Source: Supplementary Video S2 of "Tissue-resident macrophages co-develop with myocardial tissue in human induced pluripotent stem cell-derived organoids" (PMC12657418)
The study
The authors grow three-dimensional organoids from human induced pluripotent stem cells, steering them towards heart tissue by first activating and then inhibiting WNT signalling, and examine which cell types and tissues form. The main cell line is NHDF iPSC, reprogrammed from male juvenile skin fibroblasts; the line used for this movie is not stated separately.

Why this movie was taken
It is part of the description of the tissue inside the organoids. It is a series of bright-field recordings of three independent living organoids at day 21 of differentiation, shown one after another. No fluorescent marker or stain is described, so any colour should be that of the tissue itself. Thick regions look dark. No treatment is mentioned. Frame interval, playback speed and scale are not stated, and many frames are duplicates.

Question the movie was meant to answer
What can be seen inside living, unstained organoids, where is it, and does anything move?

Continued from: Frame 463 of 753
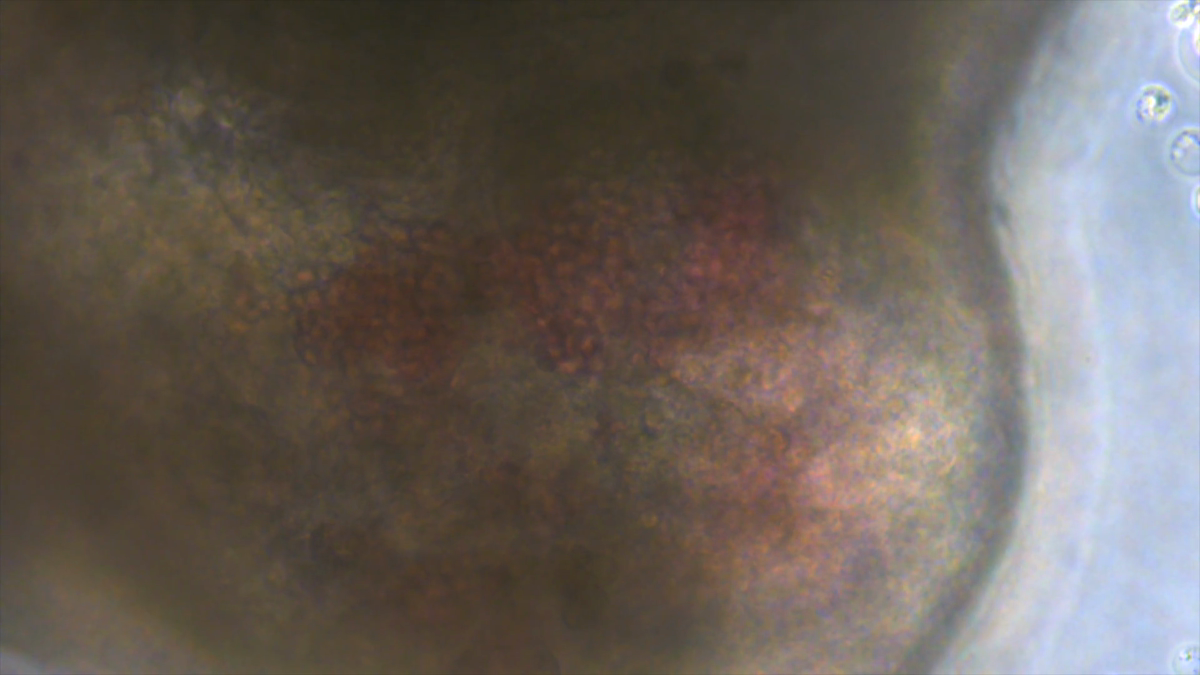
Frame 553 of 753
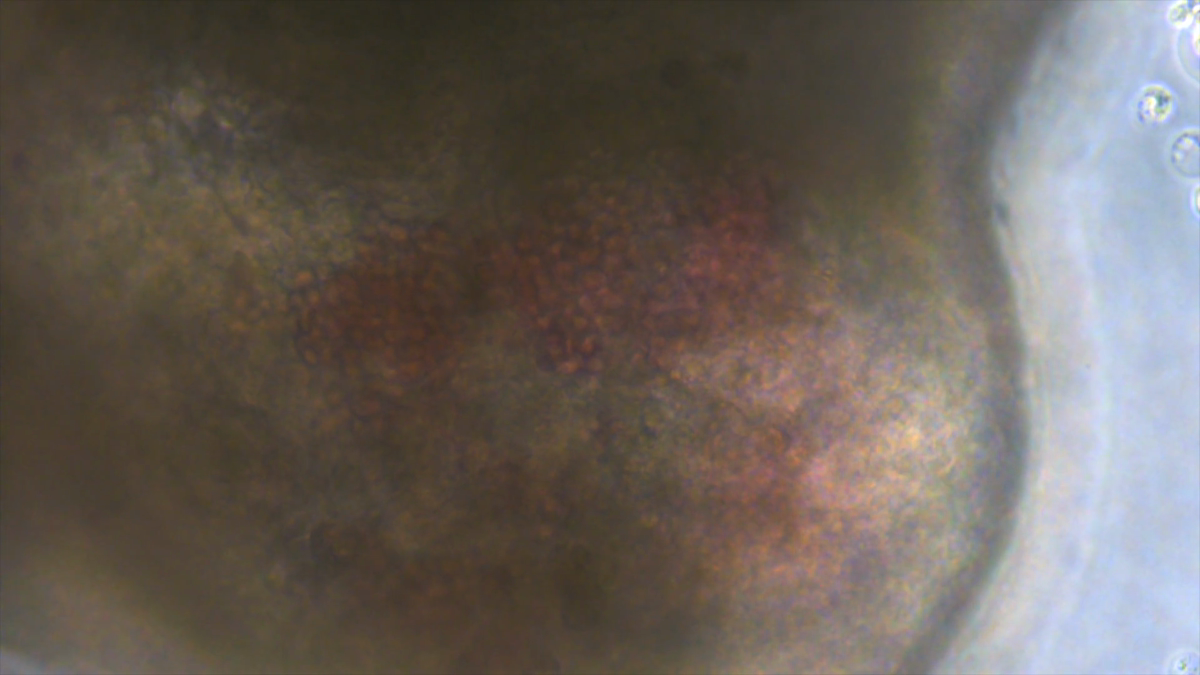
The organoid contracts three more times, beginning around frames 471, 499 and 528, and is seen close to its relaxed shape at the end. The spacing of about 29 frames and the size of the excursions match the earlier three, so it keeps a steady rhythm of six contractions through this recording. Each time the tissue behind the bulge dims and shifts, the bulge margin pulls in and both recover. Several views in the later part are held or repeated, which makes the last beat look stepped but does not interrupt the rhythm.

The packed reddish cells are swept toward the indented margin and back with every beat. Their outlines and place are restored, yet at matched relaxed moments their fine arrangement differs a little more with each beat, while the neighbouring unpigmented tissue changes much less. The small dark cluster at their lower edge also changes shape slightly. This suggests that these probably erythroid cells are loosely packed enough to shuffle slowly within a closed space, although slight changes in depth could contribute. There is still no directional flow, so a connected circulation is not shown.

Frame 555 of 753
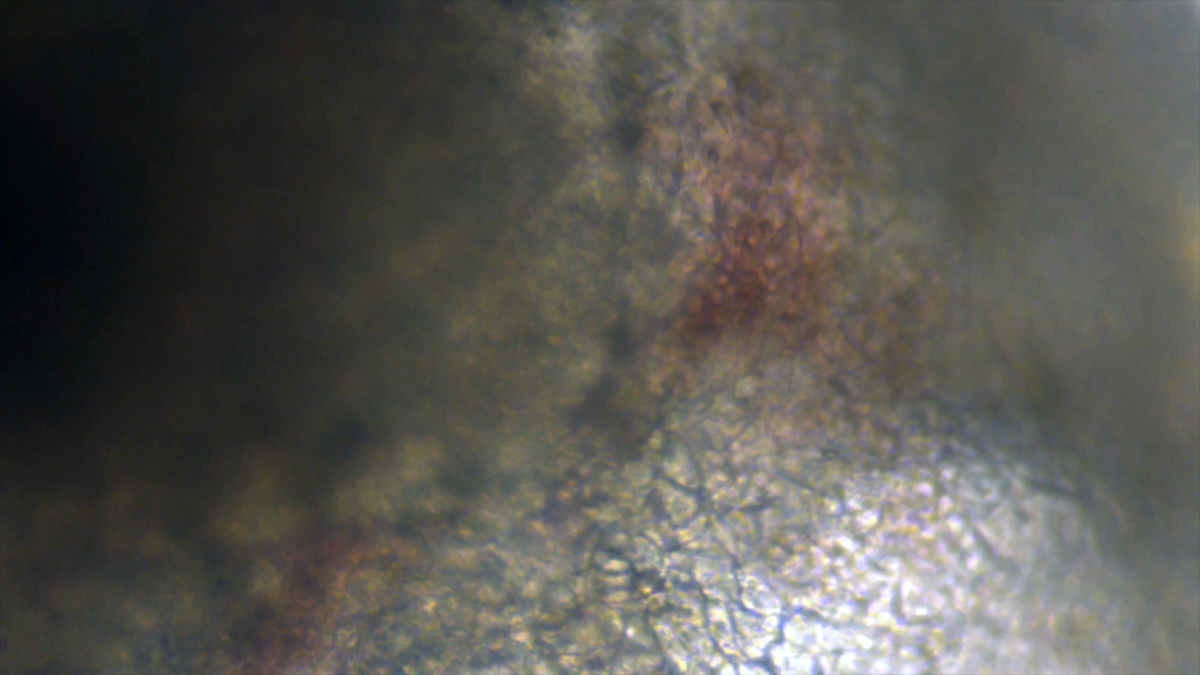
The recording cuts again, probably to the third independent organoid, so nothing here is movement. If so, all three organoids shown contain reddish cells, making their formation look like a repeatable outcome of this differentiation, although the recordings may have been selected for it.

The main patch again resolves into small, rounded, crowded cells, most deeply coloured in its middle, which fits haemoglobin-bearing erythroid cells. This patch and a smaller, more diffuse one lie along the border between thick tissue and a translucent, dome-like region, much as in the first organoid. Blood-forming cells may arise or collect there because mesoderm-derived endothelium meets another tissue such as endoderm, but that is a guess.

The translucent region carries a mesh of dark, branching lines around bright, small compartments, probably cell borders or folds in a thin wall. An endothelial network is possible, yet no lumen is resolved and the reddish cells are not seen inside the lines. Beating or flow must be judged from later frames.

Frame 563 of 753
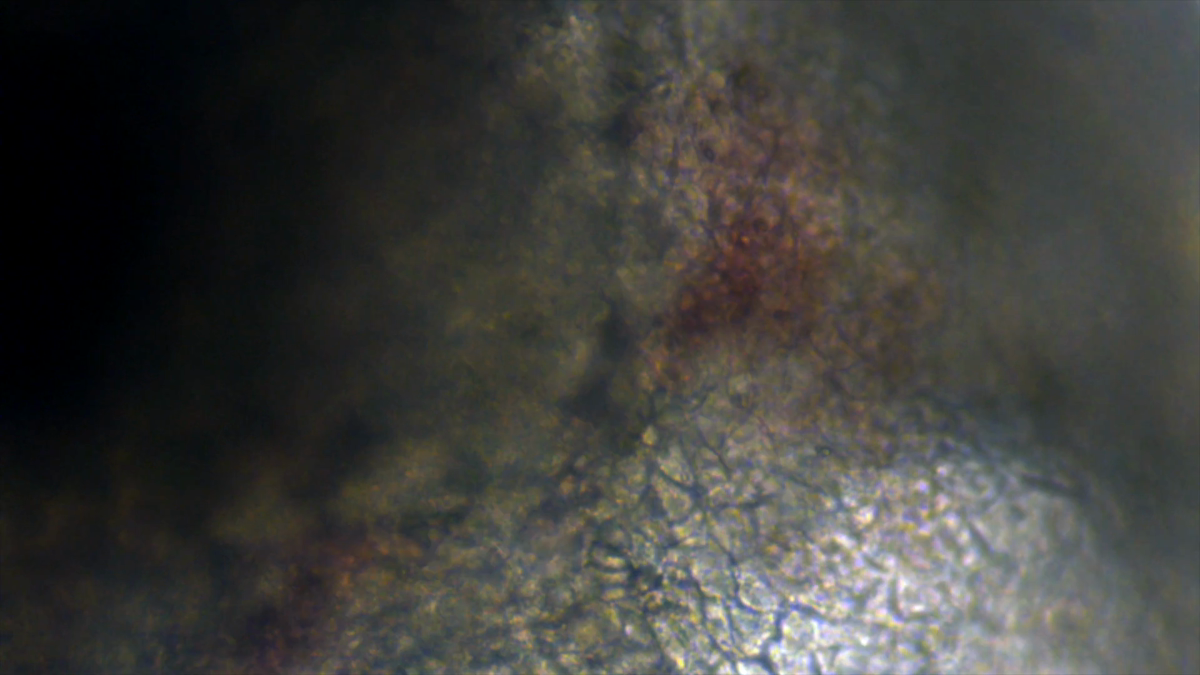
The third organoid cannot yet be judged for beat or flow. The view is a held still until about frame 561, so nothing in it could move, and it then jumps once to a darker image. The whole view dims together, thick tissue, dome and surroundings alike, so the deeper tone of the reddish patches is an exposure change, not more haemoglobin or a gathering of cells.

Across that jump the main patch of crowded reddish cells keeps its outline, its densest middle and its place against the dome, and the smaller patch stays put too. The branching lines of the dome keep their main junctions and neighbours. Parts of the tissue shift by less than one cell width and some lines look crisper, but how much time passed at the jump is unknown, so this cannot be called a movement of the organoid.

The probably erythroid cells are still best described as confined. This stretch does not show that the organoid is quiescent.

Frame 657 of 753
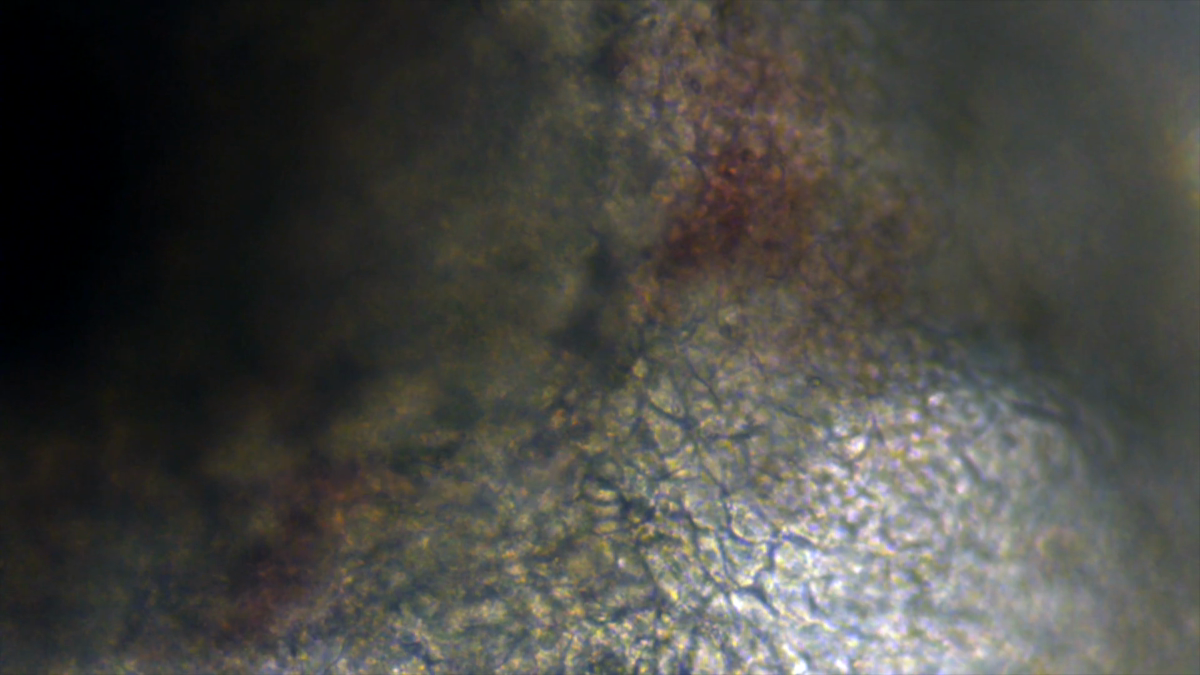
The third organoid is beating too. Three contractions begin around frames 577, 608 and 640, about 31 frames apart. In each, the dome, its mesh and the reddish cells jump together by about one cell width toward the main patch and make a smaller sideways excursion that reverses afterwards. The mesh blurs and streaks along the direction of travel only while it moves, then is sharp again with the same junctions and neighbours. The regular rhythm and the repeatable path point to contracting cardiomyocytes, probably in the thick tissue, rather than to refocusing, although no muscle is labelled and no fixed object in view excludes movement of the whole organoid.

The jump toward the main patch is not reversed, and slow creep in the same direction continues between beats. The gradual displacement of the tissue is therefore largely stepwise and tied to the beat, as if each contraction nudges the organoid along its support. The patches and dome nearly keep their spacing, so this is neither migration nor growth.

The crowded, probably erythroid cells travel with their surroundings and both patches keep their outlines. They still look confined, with no independent flow resolved.

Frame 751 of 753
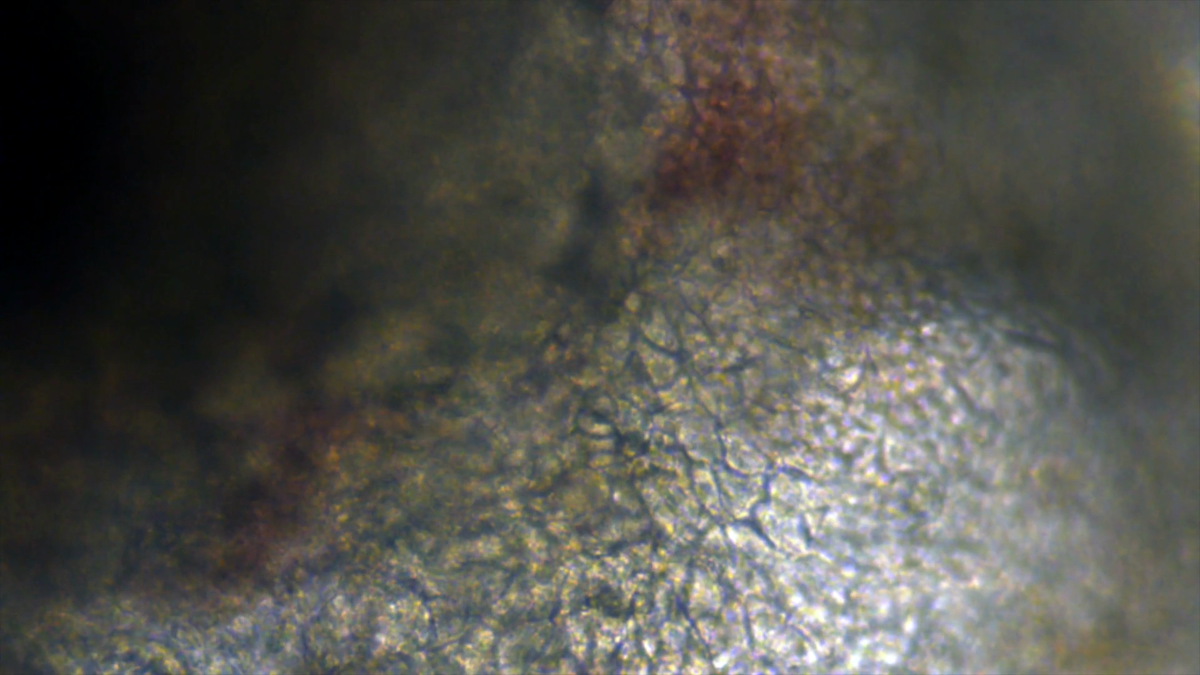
The third organoid keeps beating, with three more contractions beginning around frames 671, 702 and 733. The spacing is again about 31 frames, so all six contractions seen in this organoid form one steady rhythm. Each carries the dome and the reddish cells about one cell width toward the main patch, with a small sideways excursion that reverses. The dome's mosaic softens only during these jumps and is then sharp again with the same Y-shaped junctions and neighbours. The visible movement is therefore mainly in the plane of view, with blur from speed, and any shift in depth is smaller or unresolved. Contracting cardiomyocytes in the thick tissue probably drive it.

The organoid does not fall back after each jump, so its stepwise travel continues with the parts keeping nearly the same spacing; the thick tissue moves somewhat less than the dome. This brings more of the translucent sheet into view and shows that the smaller patch also borders it.

The probably erythroid cells remain crowded in their patches and move with the tissue. Beating rocks and displaces the pockets, but neither connected circulation nor blood formation at these sites is shown.

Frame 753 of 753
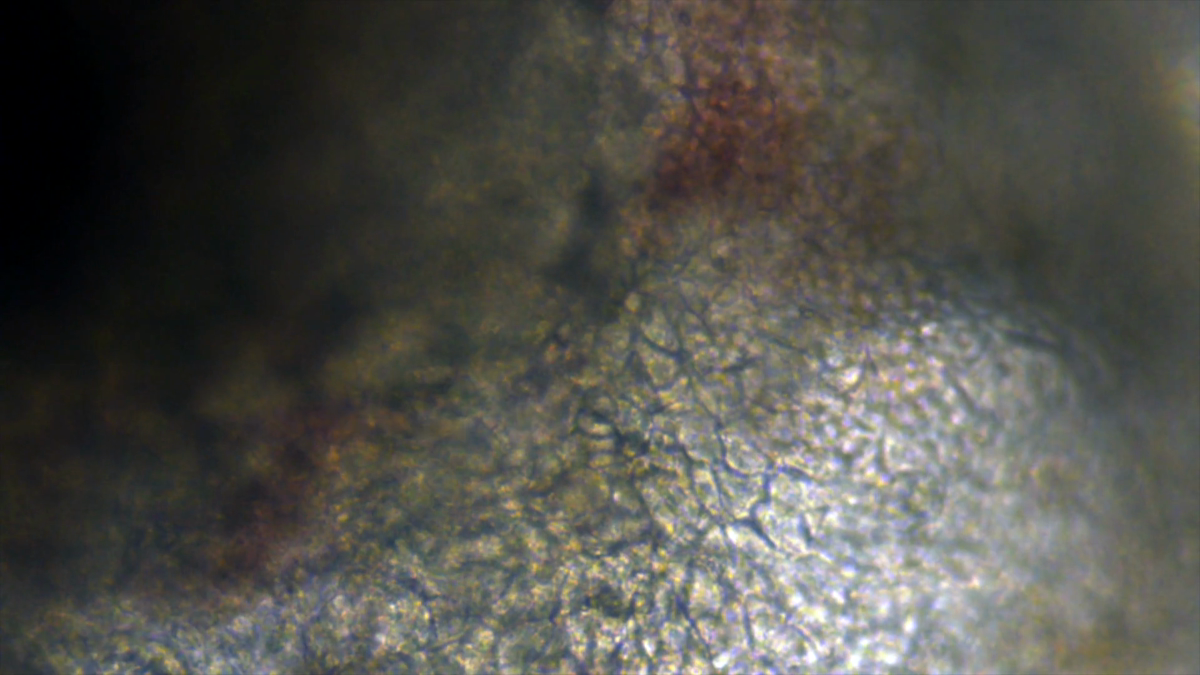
The third organoid does not visibly change over these last two frames. The dome's Y-shaped junctions, its small bright compartments and the grain of the crowded reddish cells all match, with no more difference than flicker. The last contraction began about 20 frames earlier, so the tissue is in the quiet part of its cycle, where the next beat is not yet due.

Taken together, all three organoids beat with a regular rhythm: the first and second against loose cells outside that stay still, the third without such a reference but with the same periodic pattern. Cardiomyocytes are almost certainly the cause, though none is labelled here.

What the movie leaves is confined clusters of naturally reddish, rounded cells in all three organoids, in the first and third beside a thin, translucent sheet, rocked by each beat. Haemoglobin, an endothelial lining and connected flow would each need separate tests.

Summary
Human iPSCs guided by WNT activation then inhibition can form heart-forming organoids that combine myocardium, endothelium and foregut endoderm (PMC8192303); a modified protocol also yields erythroid cells (PMC11567889). Times are frame numbers, as no interval is stated.

All three organoids beat regularly. The first (frames 1–367, closer view from 177) rocks as a whole about every 36 frames, and about every 33 in the closer view, while loose cells outside stay still. Its small, rounded, naturally reddish cells lie beside a thin polygonal sheet, and both are carried back and forth together. The second (369–553) contracts six times, about every 29 frames: the bulge margin pulls in and the reddish cells are swept about two cell widths and returned. The third (555–753), a held still until 561, contracts six times from 577, about every 31 frames. Each beat moves the translucent dome and two reddish patches about one cell width without full return, so the organoid travels stepwise.

Contracting cardiomyocytes almost certainly drive this, with elastic recoil. The reddish cells, probably erythroid, stay confined throughout.

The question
Clusters of small, rounded, reddish cells are visible in all three living organoids: at the border between thin and thick tissue in the first (177–367) and third (555–753), and within thick tissue near a bulge in the second (369–553). Their own colour suggests haemoglobin, but does not prove it.

The tissue moves rhythmically in all three. Stationary cells outside exclude stage movement in the first and second; the third has no such reference, but shows the same periodic pattern. Real beat rates cannot be given, and because playback may differ between clips the organoids should not be ranked. The reddish cells move with each beat. No vessel wall, lumen or directional flow of blood cells is shown.

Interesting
First, reddish cells border a thin polygonal sheet in two organoids. The sheet could supply a blood-supporting niche, or simply wall off a space where cells collect. The adjacency is clear, its meaning a guess. Staining for haemoglobin, CD235a, endothelial CD31 and epithelial E-cadherin, plus RUNX1 at earlier days, would separate these.

Second, beating rocks the reddish cells without transporting them. In the first organoid they return to nearly the same arrangement after each beat, although a deeper patch swings about half a cell farther than the sheet. In the second their fine arrangement changes slightly more with each beat than that of neighbouring tissue, which suggests slow shuffling in a closed pocket. Confidence is moderate, because depth changes could contribute. Fast imaging with single-cell tracking, and dye injected into pockets, would test mobility and connection.

Third, recovery differs. The first and second organoids return almost to rest after each beat, while the third steps onward with each one, perhaps because it is less firmly held. Confidence is high for the stepping and low for its cause. The study's other movies show ACTN1-positive muscle with PECAM1-positive capillaries, which supports muscle as the motor. Calcium imaging with blebbistatin would show whether contraction drives both the rocking and the stepping, and whether stopping it alters the reddish cells.

